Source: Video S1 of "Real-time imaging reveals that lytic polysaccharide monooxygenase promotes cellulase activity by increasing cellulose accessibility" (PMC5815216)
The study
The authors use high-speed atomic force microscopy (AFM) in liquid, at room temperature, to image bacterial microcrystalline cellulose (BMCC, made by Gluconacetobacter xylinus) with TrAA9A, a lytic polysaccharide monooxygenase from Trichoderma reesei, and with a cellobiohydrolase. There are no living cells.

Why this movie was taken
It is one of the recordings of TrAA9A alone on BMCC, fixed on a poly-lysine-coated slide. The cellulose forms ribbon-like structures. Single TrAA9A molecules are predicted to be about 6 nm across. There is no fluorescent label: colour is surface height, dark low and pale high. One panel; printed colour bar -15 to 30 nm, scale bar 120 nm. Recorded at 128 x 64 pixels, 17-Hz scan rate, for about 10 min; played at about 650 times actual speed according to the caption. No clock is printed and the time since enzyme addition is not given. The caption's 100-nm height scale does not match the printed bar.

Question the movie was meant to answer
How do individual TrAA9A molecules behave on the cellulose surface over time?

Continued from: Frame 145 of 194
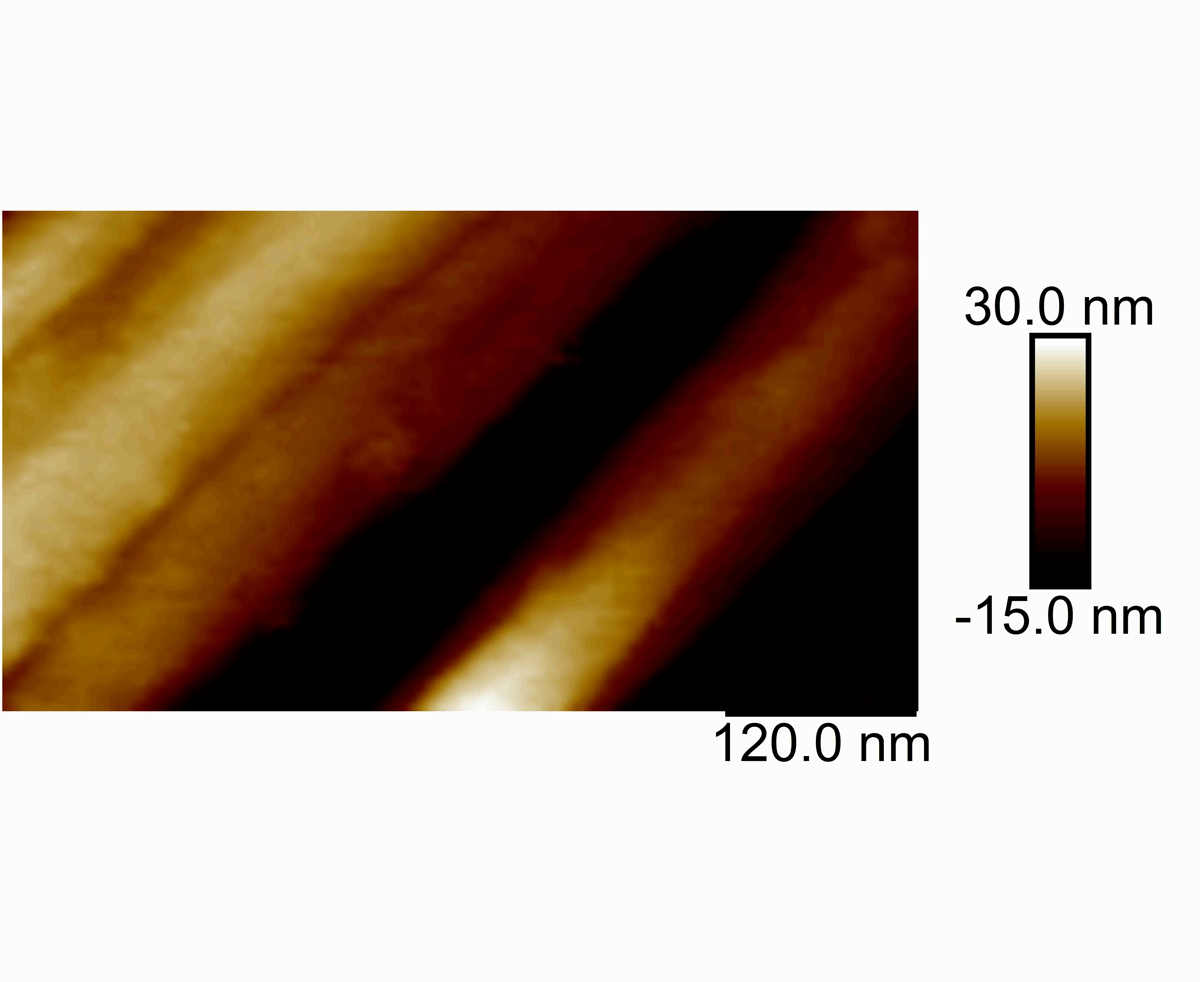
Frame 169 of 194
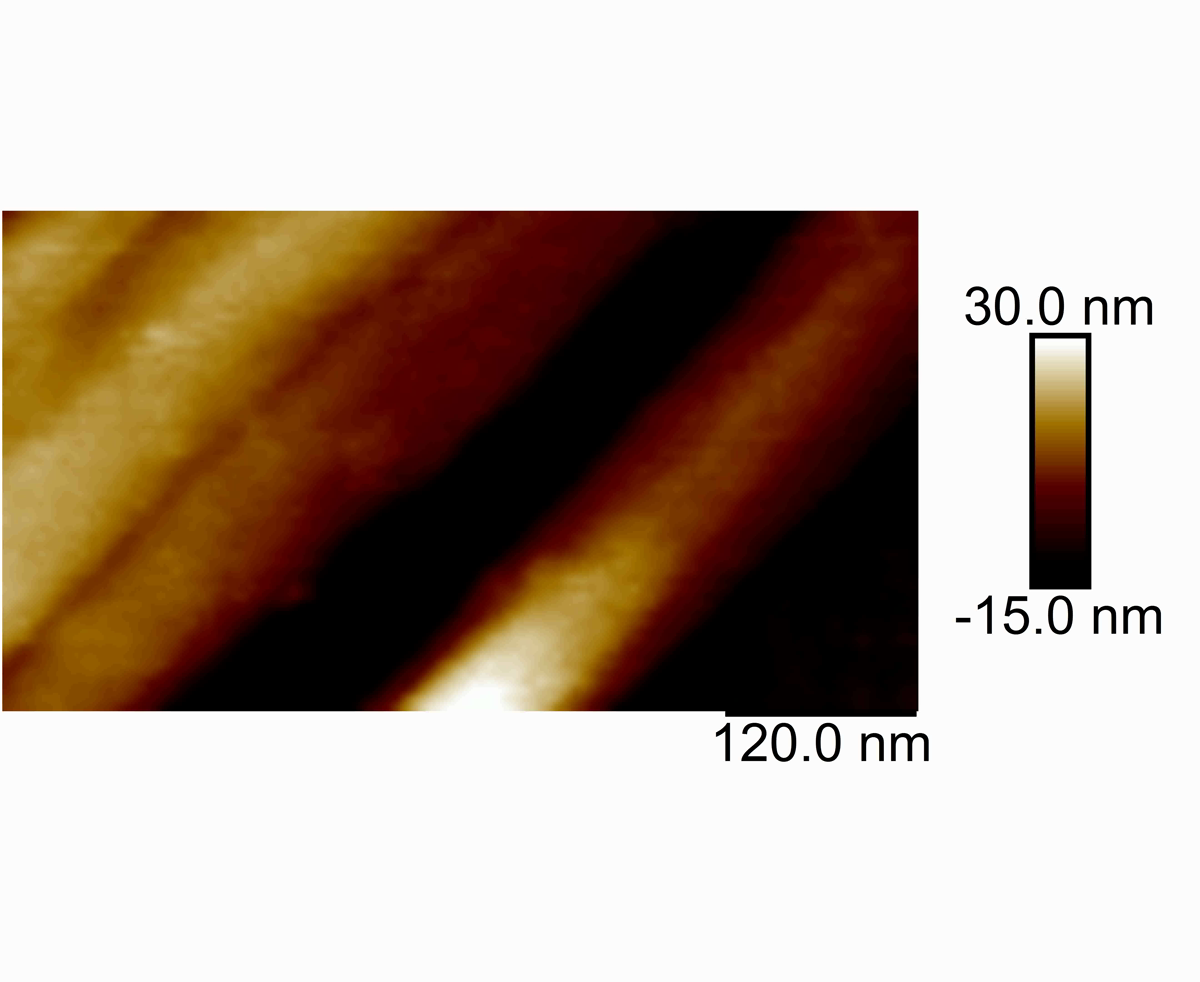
TrAA9A, alone or in a small group, probably ends its long stay on the high strand beside the groove. The spot remains faint at first, then stands up compact, about 3 nm tall, about 25 to 30 s into the interval. It widens within another 12 to 15 s and is no longer distinct by about a minute. Since it first settled it has been there, with brief dimmings, for close to four minutes, much longer than the brief visits elsewhere. In AFM of another AA9 enzyme, single molecules stayed about one minute on average (PMC5638905), so several molecules replacing one another is a fair alternative to one tight contact.

In the current frame a different raised spot shows on the strand's crest, some 80 to 90 nm farther along. Nothing tracks between the two, so a new arrival is as likely as a long hop.

The flank bump spreads toward the bundle's edge, then becomes compact, then a low mound. A particle whose contact loosens and tightens fits this; so does a flexible cellulose chain bundle pushed by the tip, and persistence alone cannot identify enzyme.

The edge nick closed within 12 to 15 s, supporting the view that it was a scan artefact. The ribbons remain continuous, with no visible cut.

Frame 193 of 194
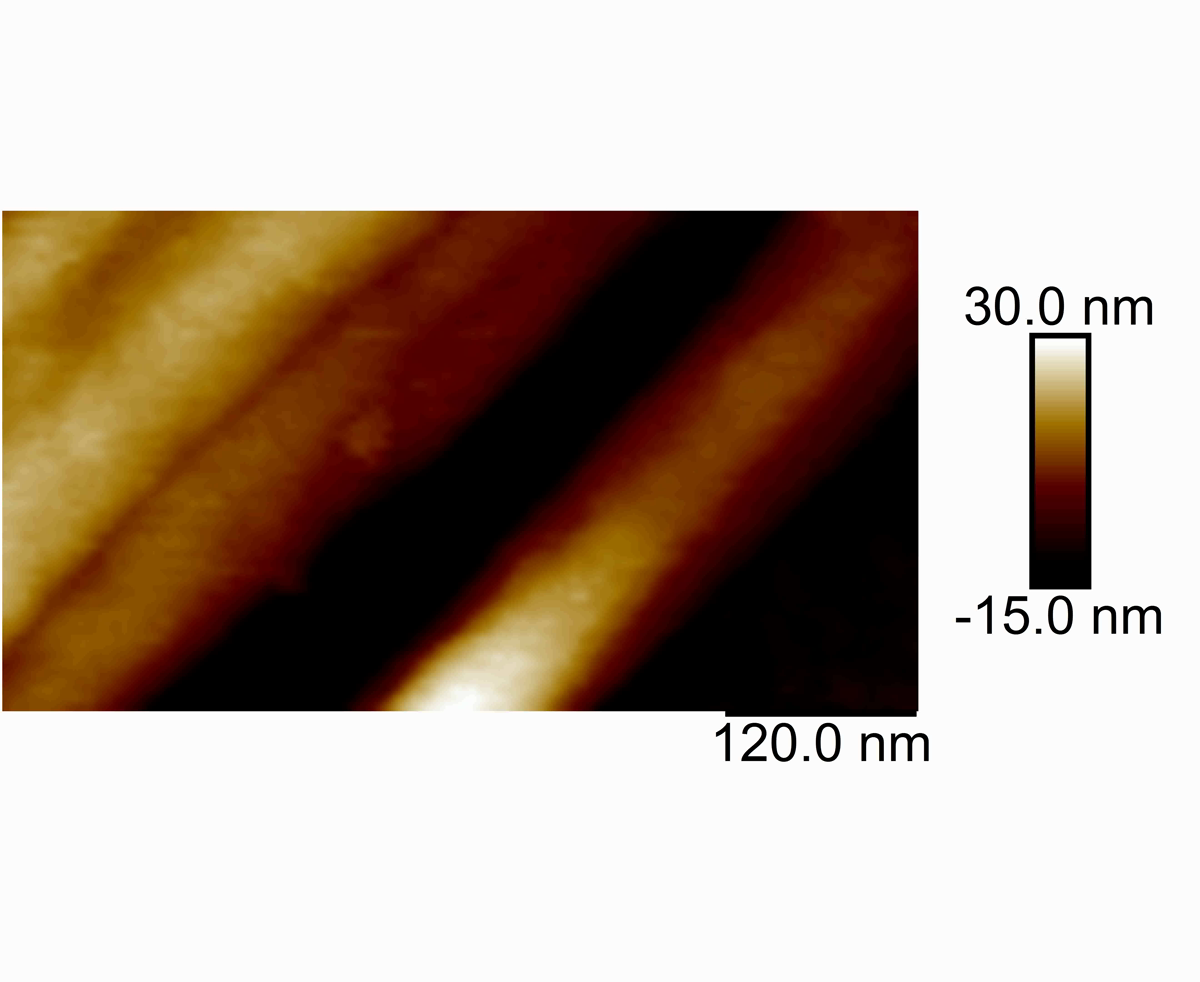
TrAA9A, alone or in small groups, probably keeps making short visits to the cellulose while the contact at the flank site stays changeable. The raised spot on the high strand's crest is gone by the next scan, so it was a brief stay. The long-occupied site beside the groove is empty. A weak spot shows on the strand in the last 10 to 15 s, within about 30 nm of that site and some 75 nm from the brief one. It barely clears the surface roughness, so a return is possible but not established.

The flank bump starts as a low patch, rounds up, turns diffuse about 35 to 40 s in, then rounds up again at the same place and is at its tallest near the end. Such reversals fit rebinding at a favoured site, or a tethered chain bundle lifting and resettling. The edge protrusion stays where it is.

The ribbons remain continuous over about 10 min. Broken bonds in single chains could escape this resolution, so the movie supports site-favouring contacts, some brief and some lasting minutes, but neither shows nor excludes cleavage.

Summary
TrAA9A is a fungal monooxygenase with a catalytic domain and a cellulose-binding module (PMC8528726) that oxidatively breaks cellulose chains. Here the substrate is parallel BMCC ribbons, and raised particles that come and go are probably enzyme, alone or clustered. Times assume about 3 s per frame, from the caption's 10 min. Each scan is shown twice, so a new view comes about every 6 s; the stated scan rate would make it about 4 s and all times about 40% shorter.

In the first 40 s a bump on the thinner ribbon's crest glides nearly 40 nm lengthwise, then fades. Just after 1 min a bump on the main bundle's lower strand shifts some 30 nm the same way, and an edge protrusion that had vanished returns with a landing particle. At about 2.5 min a larger particle, 9 nm tall, appears beside the protrusion; it leaves, the site is re-occupied for about 40 s, clears, and is visited once more. At about 4 min a long-standing rough patch on the flank shifts and disappears while a new bump forms nearby and stays, changing shape, to the end. At 4.7 to 5 min the protrusion slips about 35 nm along the edge. A large particle visits the lower strand at about 5.6 min for under 15 s. A spot on the high strand lasts from about 4.4 to 8.3 min. The ribbons stay continuous.

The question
The movie answers the question partly. Particles assumed to be TrAA9A show short visits of seconds to tens of seconds, stays or repeated refilling of minutes, and return to the same sites. Frame 49 shows the large particle, and frame 97 shows its site cleared and the protrusion moved. The flank bump and the high-strand spot (both in frames 97, 121 and 145) show longer occupancy. Lengthwise movement occurs at least three times: two bumps between frames 1 and 25, and the protrusion between frames 91 and 97. These moves are short and go both ways along the axis, so diffusion or tip pushing fits as well as directed sliding. Individual molecules are not resolved: points are about 4.5 nm apart, particles look far broader than 6 nm, and there is no enzyme-free control here. Cleavage is neither shown nor excluded.

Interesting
1. Bumps move along the axis, although two other AA9 enzymes stayed immobile once bound (PMC5638905). TrAA9A held mainly by its binding module might slide, or the tip may push it; the protrusion could also be a moving chain end. Confidence: high that they move, low for cause. Test: repeat at lower force and with rotated scan direction, with and without the binding module.

2. The largest particles span about 35 to 40 nm and stand 7 to 9 nm tall. TrAA9A may cluster, but tip broadening, smearing or a loose cellulose fragment could explain them. Confidence: low. Test: image faster with sharper tips, vary enzyme concentration, and compare with single-molecule fluorescence.

3. Dwell times differ widely. Another AA9 enzyme showed about 14-s and 60-s stays (PMC12699106), but the high-strand spot lasts close to 4 min and the flank bump over 5. Several molecules may replace one another, or a tethered chain bundle may lift and resettle. Confidence: high that they persist, low for identity. Test: compare with no enzyme and with or without reductant, then wash the enzyme off and re-image the sites.

